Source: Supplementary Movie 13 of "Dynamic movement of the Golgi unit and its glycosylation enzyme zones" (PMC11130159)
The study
The authors use CRISPR/Cas9 to tag glycosylation enzymes at their own genes in human cells, so that they are made at natural levels, and use super-resolution microscopy to see where they sit within the Golgi and how they behave over time.

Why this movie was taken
To compare two enzymes directly in the same living cell. It shows part of the Golgi of a Caco2 double knock-in cell. XYLT2, which starts glycosaminoglycan chains, carries a Halo tag (magenta). GALNT6, which starts O-linked (mucin-type) sugar chains, carries two SNAP tags (green). Both are labelled with fluorescent ligands; there is no separate marker for the Golgi outline, and no drug treatment is mentioned. Single panel: a 3D view rebuilt from deconvolved spinning-disk (SCLIM) stacks, one volume every 3 s, played at 15x real time. No clock is visible in the frames supplied. Each grid square is 1.09 µm. The first frame carries title text.

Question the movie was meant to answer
How are the XYLT2 and GALNT6 signals arranged relative to each other in the living Golgi, and does this change over time?

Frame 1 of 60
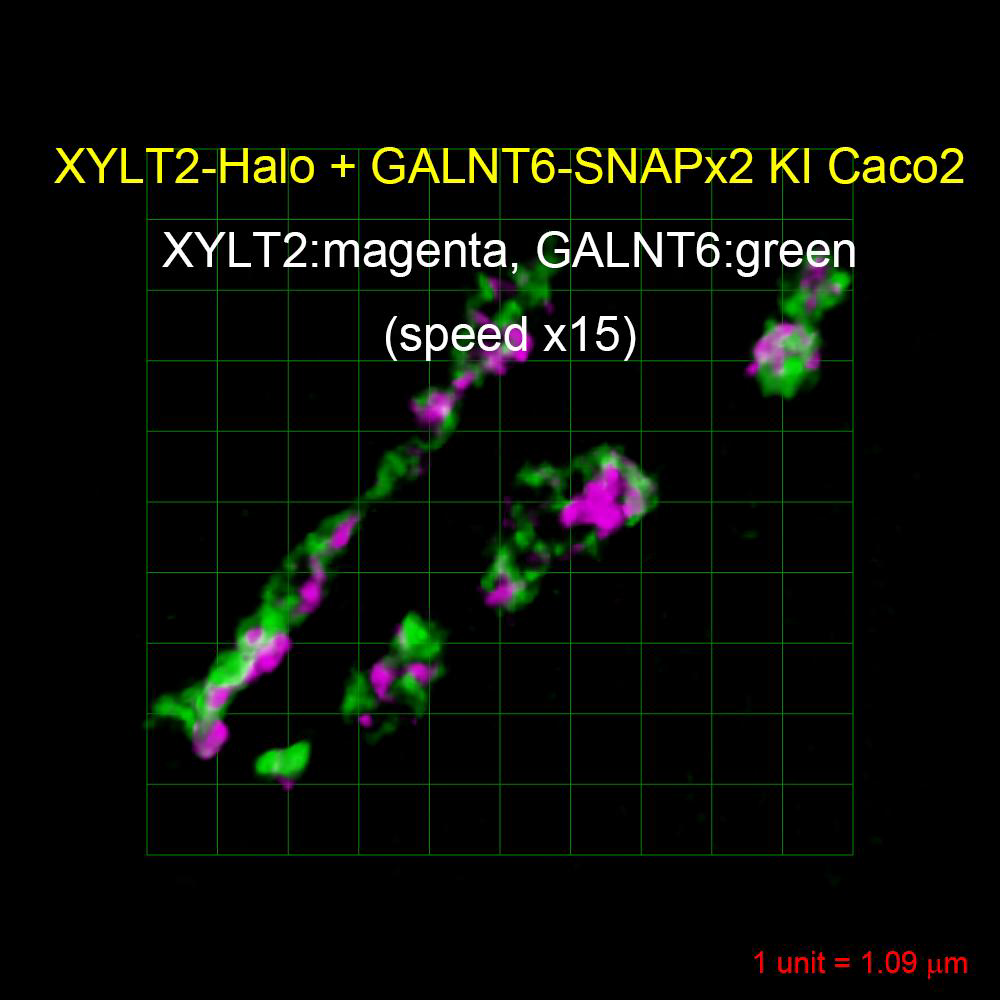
The Golgi of this Caco2 intestinal epithelial cell is holding two chain-starting enzymes largely in separate, adjoining membrane zones. Both act on proteins passing through the Golgi lumen: XYLT2 adds xylose to serines of proteoglycan core proteins, committing them to glycosaminoglycan chains, while GALNT6 adds GalNAc to serines or threonines, starting mucin-type chains. Golgi enzymes are generally membrane-anchored and kept in place by retention and COPI-dependent recycling while cargo moves on. Because both are tagged at their own genes, their segregation is unlikely to be an overexpression artefact.

GALNT6 forms the more continuous network, running along a ribbon-like element nearly 10 µm long and around several separate-looking pieces, which may be joined by membrane containing neither enzyme. XYLT2 is concentrated in discrete patches, mostly a few hundred nanometres wide, set against or between the GALNT6 areas; one larger patch, about 1.3 µm long, is partly enclosed by GALNT6. The ribbon's thin neck carries mainly GALNT6. Segregation is uneven: the large patch overlaps GALNT6 only at its edges, but on the lower ribbon roughly half of the XYLT2 area also carries GALNT6, through true mixing or membranes superimposed in this projection.

The zones could be different cisternae or domains within one cisterna; without cis or trans markers, this frame cannot say. In Golgi ministacks of other cells, two enzymes at a similar cis-trans level occupied partly distinct domains within the cisternal interior (PMC6294550), so both remain plausible. The time series tests whether the zones persist, move or exchange enzyme.

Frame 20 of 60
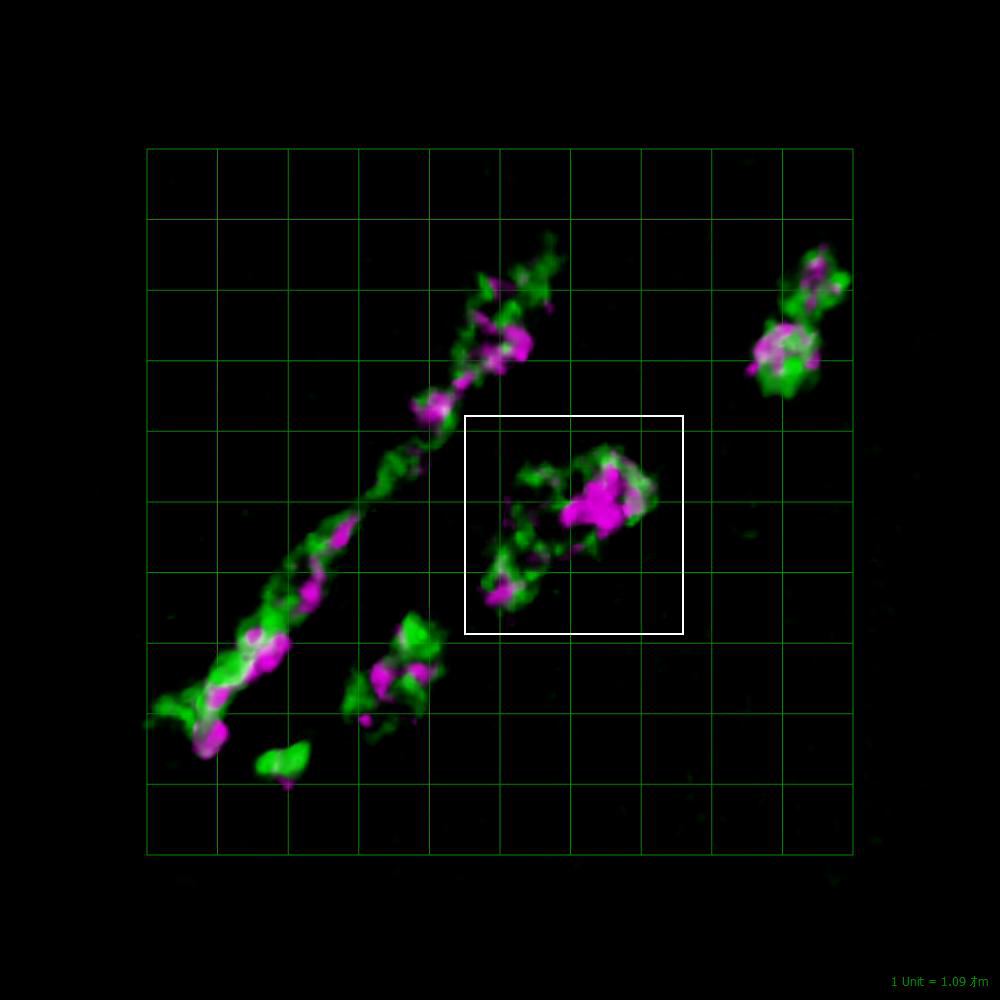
Neither enzyme zone has visibly changed: the large XYLT2 patch, the GALNT6 membrane partly enclosing it and even the faintest specks match the opening view in shape and position. Living Golgi membranes usually shift at least slightly within seconds, so so exact a match probably means the same volume is being held on screen, with a box added around the piece holding that patch. It should not be read as a minute of stable segregation; persistence and exchange remain untested.

With the title gone, the upper end of the ribbon shows the same arrangement in a looser form. GALNT6 forms an open, irregular mesh there, and XYLT2 occupies patches within and along it, including a cluster about 1 µm across with a small GALNT6-rich spot inside. Adjoining zones are therefore common to several Golgi elements, not peculiar to the boxed one, though whether they are separate cisternae or domains of one is still open.

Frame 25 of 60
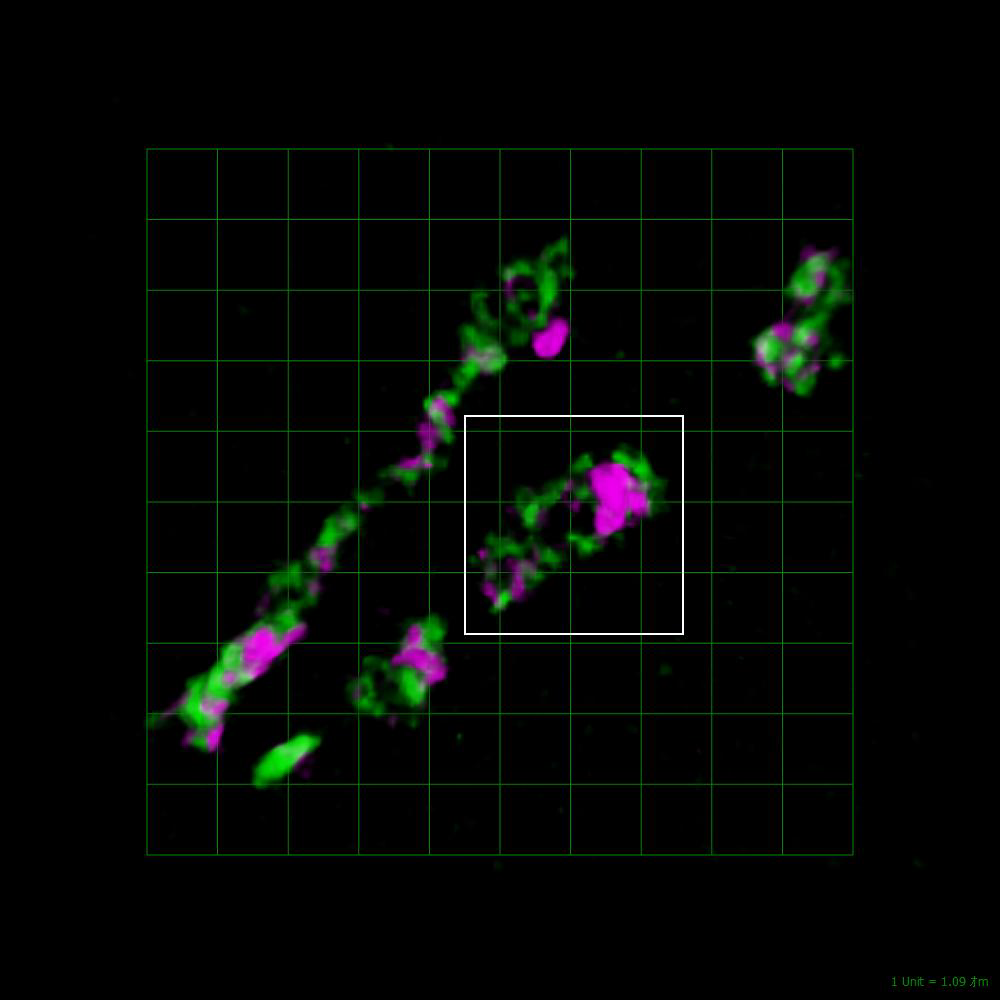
The Golgi is now visibly moving, and its two enzyme zones remain mostly distinct while their membranes rearrange. If each frame is one volume, this spans about 15 s. XYLT2's large patch in the boxed piece stays at the same end throughout, but it turns lobed, is briefly interspersed with GALNT6 spots, then becomes compact again with GALNT6 beside it. That suggests a persistent domain with a mobile border, although a reorienting membrane seen in projection could look similar.

At the ribbon's upper end, an XYLT2 patch also persists and finishes as a compact body beside the GALNT6 mesh. It may be budding or still tethered by unlabelled membrane; one frame cannot tell. The small GALNT6 piece elongates slightly and still carries almost no XYLT2.

Signal at the ribbon's neck fades and returns, so its gaps need not mean scission and rejoining. Finer mesh strands change between successive volumes, too quickly to trace individually, and noise sharpened by deconvolution may contribute. Enzyme transfer between zones is therefore not shown.

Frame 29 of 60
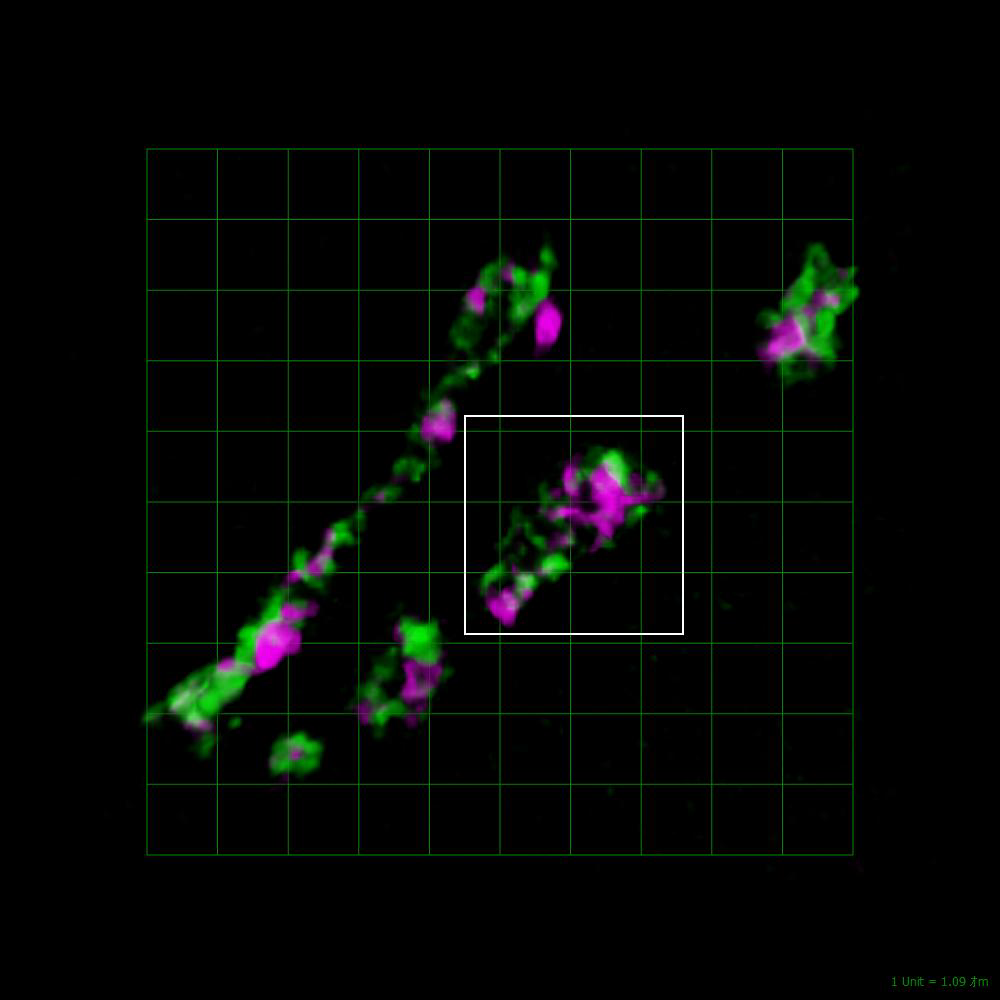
Over about 12 s, if each frame is one volume, the Golgi keeps its XYLT2 and GALNT6 zones side by side while their outlines are remodelled. In the boxed piece, the large XYLT2 domain stays at its end but changes from compact to branched, with arms reaching between GALNT6 areas. XYLT2 also becomes more concentrated at the opposite tip and remains there, which could reflect local clustering, membrane flow or reorientation; no transfer between the two ends can be followed.

The compact XYLT2 body at the ribbon's upper end remains beside the GALNT6 mesh in every volume, barely shifting. That weakens the idea of a departing carrier and favours a domain held in place, probably by unlabelled membrane. The small GALNT6 piece becomes rounder and shows XYLT2 first at its edge, then near its centre, so my earlier description of it as almost free of XYLT2 does not hold over time. Rotation or faint signal could explain this without new enzyme arriving.

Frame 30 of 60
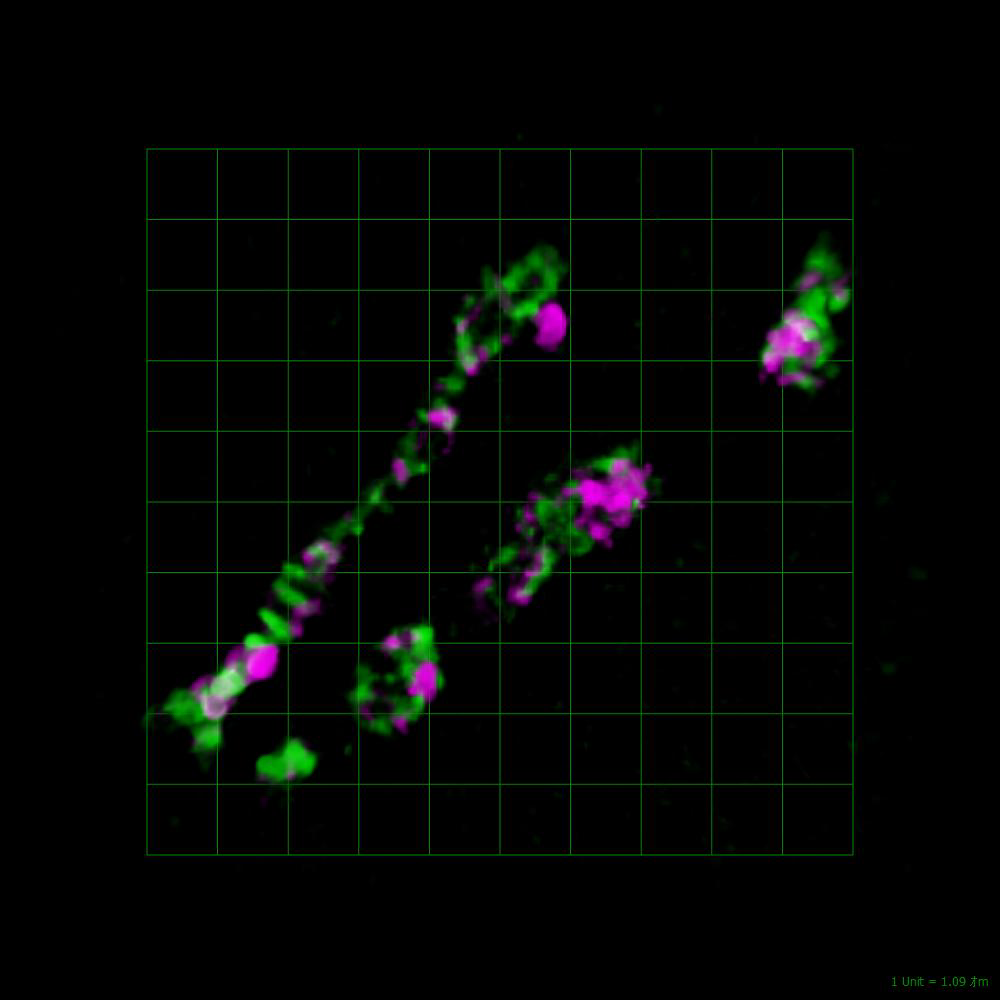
The Golgi keeps XYLT2 and GALNT6 mostly apart even as nearly every element changes shape, probably in about 3 s if this is the next volume. In the piece that was boxed, the branched XYLT2 domain gathers into a cluster of rounded lobes at the same end. XYLT2 at the opposite tip breaks into fainter spots, so the concentration I described as remaining there was short-lived.

The neighbouring piece opens into a GALNT6 mesh around a dark centre, with a compact XYLT2 patch at its edge. Along the lower ribbon, GALNT6 resolves into short cross-bars with XYLT2 beside them, suggesting small enzyme domains linked in series, though deconvolution may exaggerate the gaps. Stronger overlap near that end could be brief mixing or stacked membranes seen in projection.

The compact XYLT2 body at the ribbon's upper end again stays put, further supporting a retained domain. The small GALNT6 piece becomes two-lobed and loses its visible XYLT2 centre, more consistent with rotation or faint signal than stable new enzyme.

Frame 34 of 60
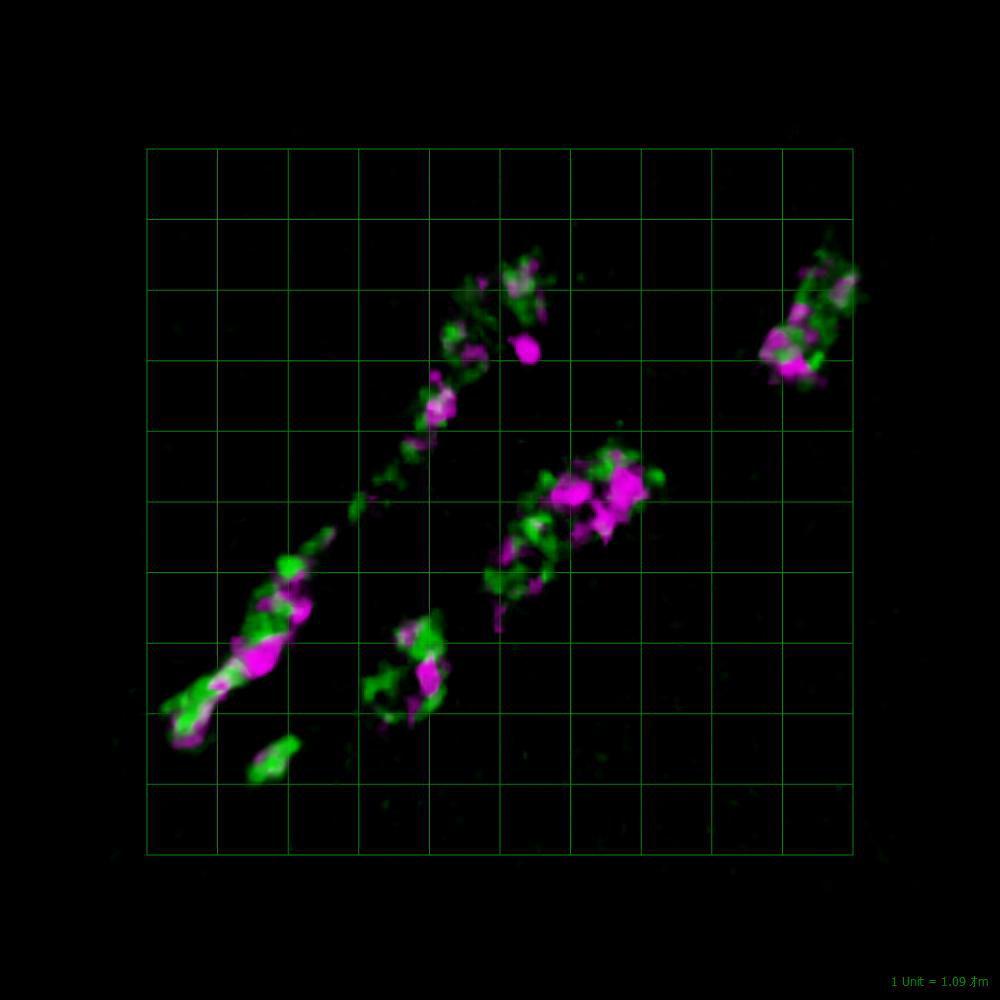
The Golgi keeps its main XYLT2 domains in place while the surrounding GALNT6 mesh rearranges, over about 12 s. XYLT2 patches persist on the upper neck, on the lower ribbon and at the edge of the neighbouring piece. In the formerly boxed piece, the large XYLT2 domain goes from two masses to one and back to two lobes at the same end. Such reversal suits local retention within continuous membrane, or cisternae tilting in projection, better than lasting division.

At this piece's opposite tip, a small XYLT2 spot stands just apart in three of the four volumes and is joined by a thin process in the last. It may be a bead at the end of a tubule whose stalk is only sometimes bright enough to see.

The compact XYLT2 body at the ribbon's upper end now moves: it shrinks, partly regrows, shifts by roughly 0.6 µm and ends apart from visible GALNT6. It could be a carrier or a domain on an unlabelled tether.

The ribbon's lower end loses its forked outline but keeps substantial overlap throughout, making merely momentary mixing less likely; stacked membranes remain possible. The cross-bars vanish by the next volume, so they were not lasting units.

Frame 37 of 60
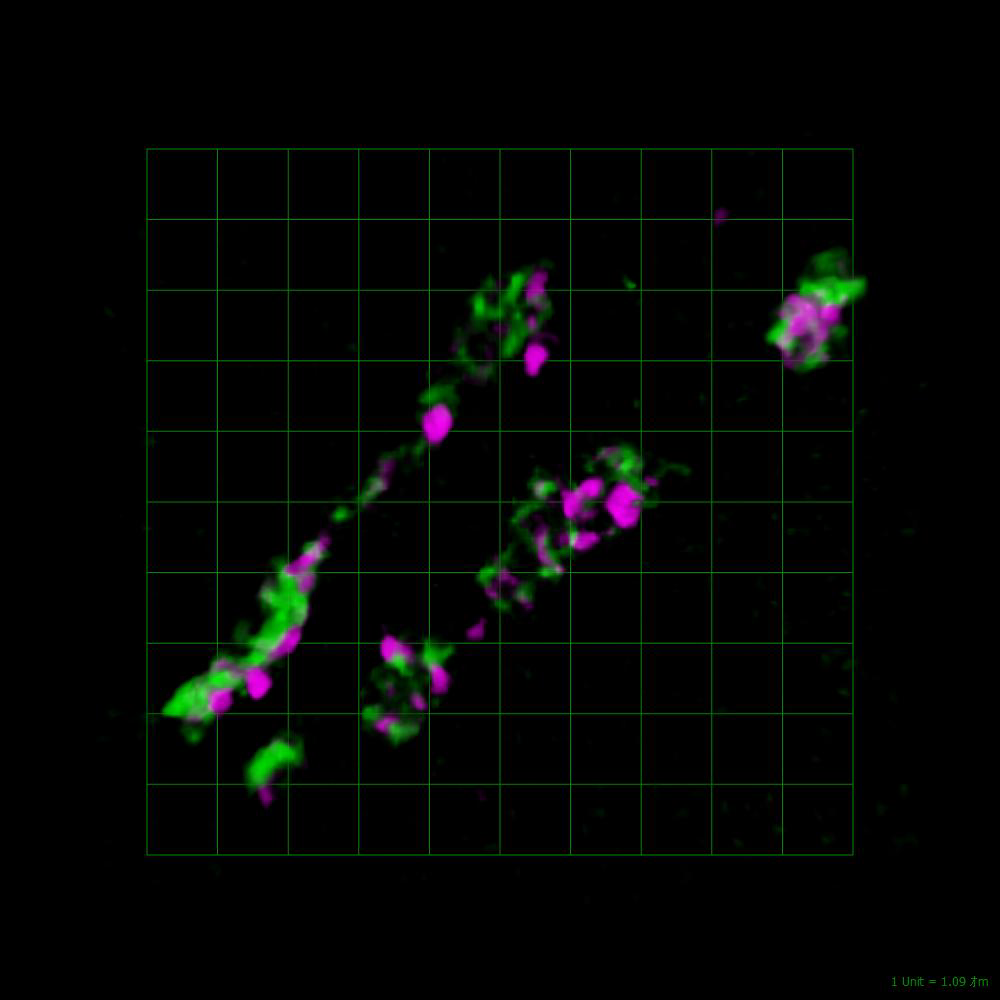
The Golgi's largest XYLT2 domain, in the formerly boxed piece, breaks over these three volumes, about 9 s, into several compact bodies around a GALNT6 mesh. Its biggest body now holds only about half of the piece's bright XYLT2. Across the whole Golgi, overlap between the enzymes changes little until a modest drop in the last volume, so this is local rearrangement rather than general unmixing. On the ribbon's upper neck, XYLT2 that overlapped GALNT6 becomes a distinct body about 0.5 µm across by the next volume and stays in place. Lower down, overlap persists for two volumes, then partly resolves into XYLT2 patches beside a more continuous GALNT6 strand. Lateral sorting or reorienting cisternae could do this.

At the tip of the formerly boxed piece, the thin XYLT2 process fades, then a separate spot appears about 0.4 µm away, toward the neighbouring piece, without visible GALNT6. It may be a tubule pinching off a carrier. But a spot stood almost at the same place several volumes earlier, so a recurring bead on an unlabelled tether is at least as likely, and no delivery is seen.

The XYLT2 body at the ribbon's upper end almost disappears for two volumes, then a bright body stands beside the GALNT6 mesh again. This fits a tethered domain better than a departing carrier, though its identity through the gap is uncertain.

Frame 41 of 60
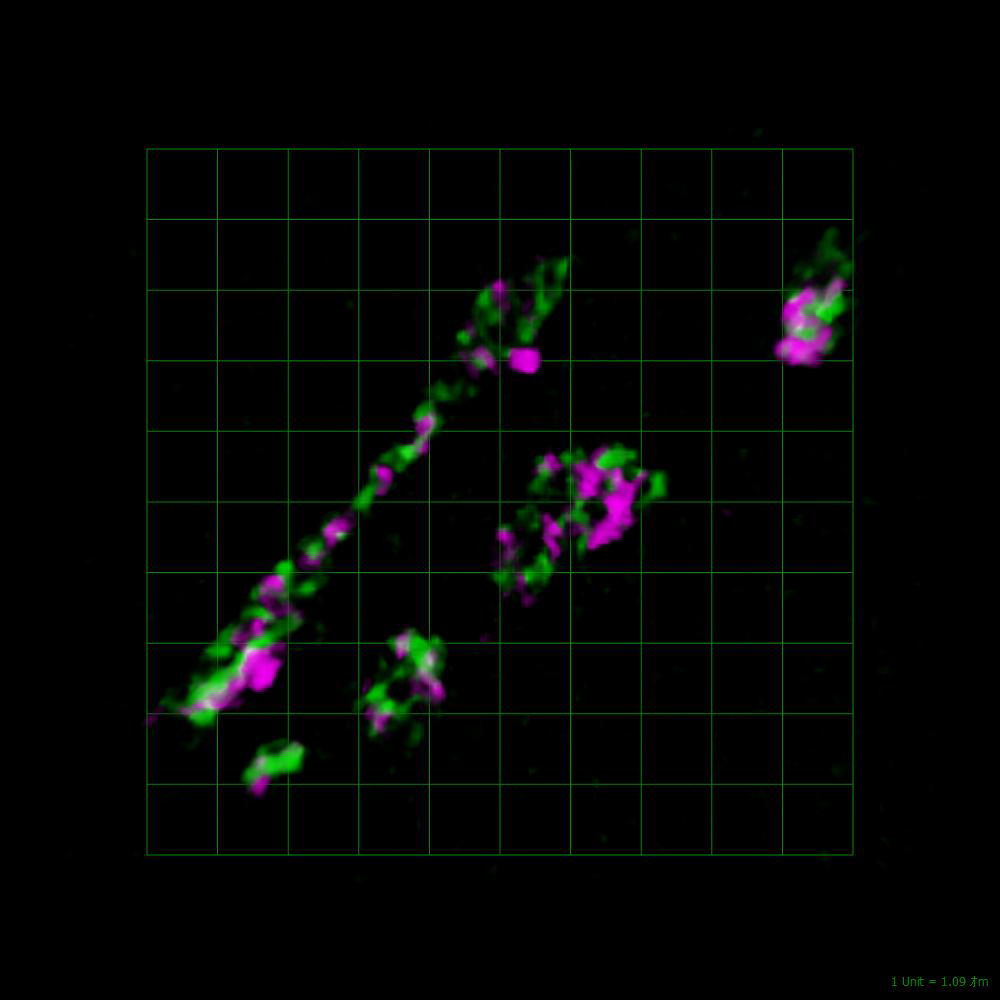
The Golgi goes on reshaping its XYLT2 domains without merging them with GALNT6, over about 12 s. The isolated piece far from the ribbon, first a two-lobed element about 2.6 µm long and still about 2.1 µm in the last interval, is now compact, about 1.5–1.8 µm long, with a larger XYLT2 core and little left of its GALNT6-rich far lobe. A unit tilting toward the viewer would shorten like this, as would the lobe being drawn in; loss of the lobe to elsewhere is not seen.

On the upper neck, the XYLT2 body persists through three more volumes, then abruptly shrinks to a thin partly overlapping streak as the gapped neck becomes a beaded strand of alternating enzymes. XYLT2 may have spread along the membrane, but tilting could also do this.

In the formerly boxed piece, XYLT2 opens into a thin network, then gathers into a band over 1 µm long at the same end. Lower on the ribbon, its patch enlarges and overlap returns along the border.

My candidate carrier stays within about 0.2 µm between pieces, is briefly touched by a GALNT6 arm from its neighbour, then almost vanishes: a tether is now likelier than directed transport, and no delivery is shown. The ribbon's upper-end body wanders by only about 0.3 µm. Even the small GALNT6 piece keeps an XYLT2 spot at one edge, faint at times.

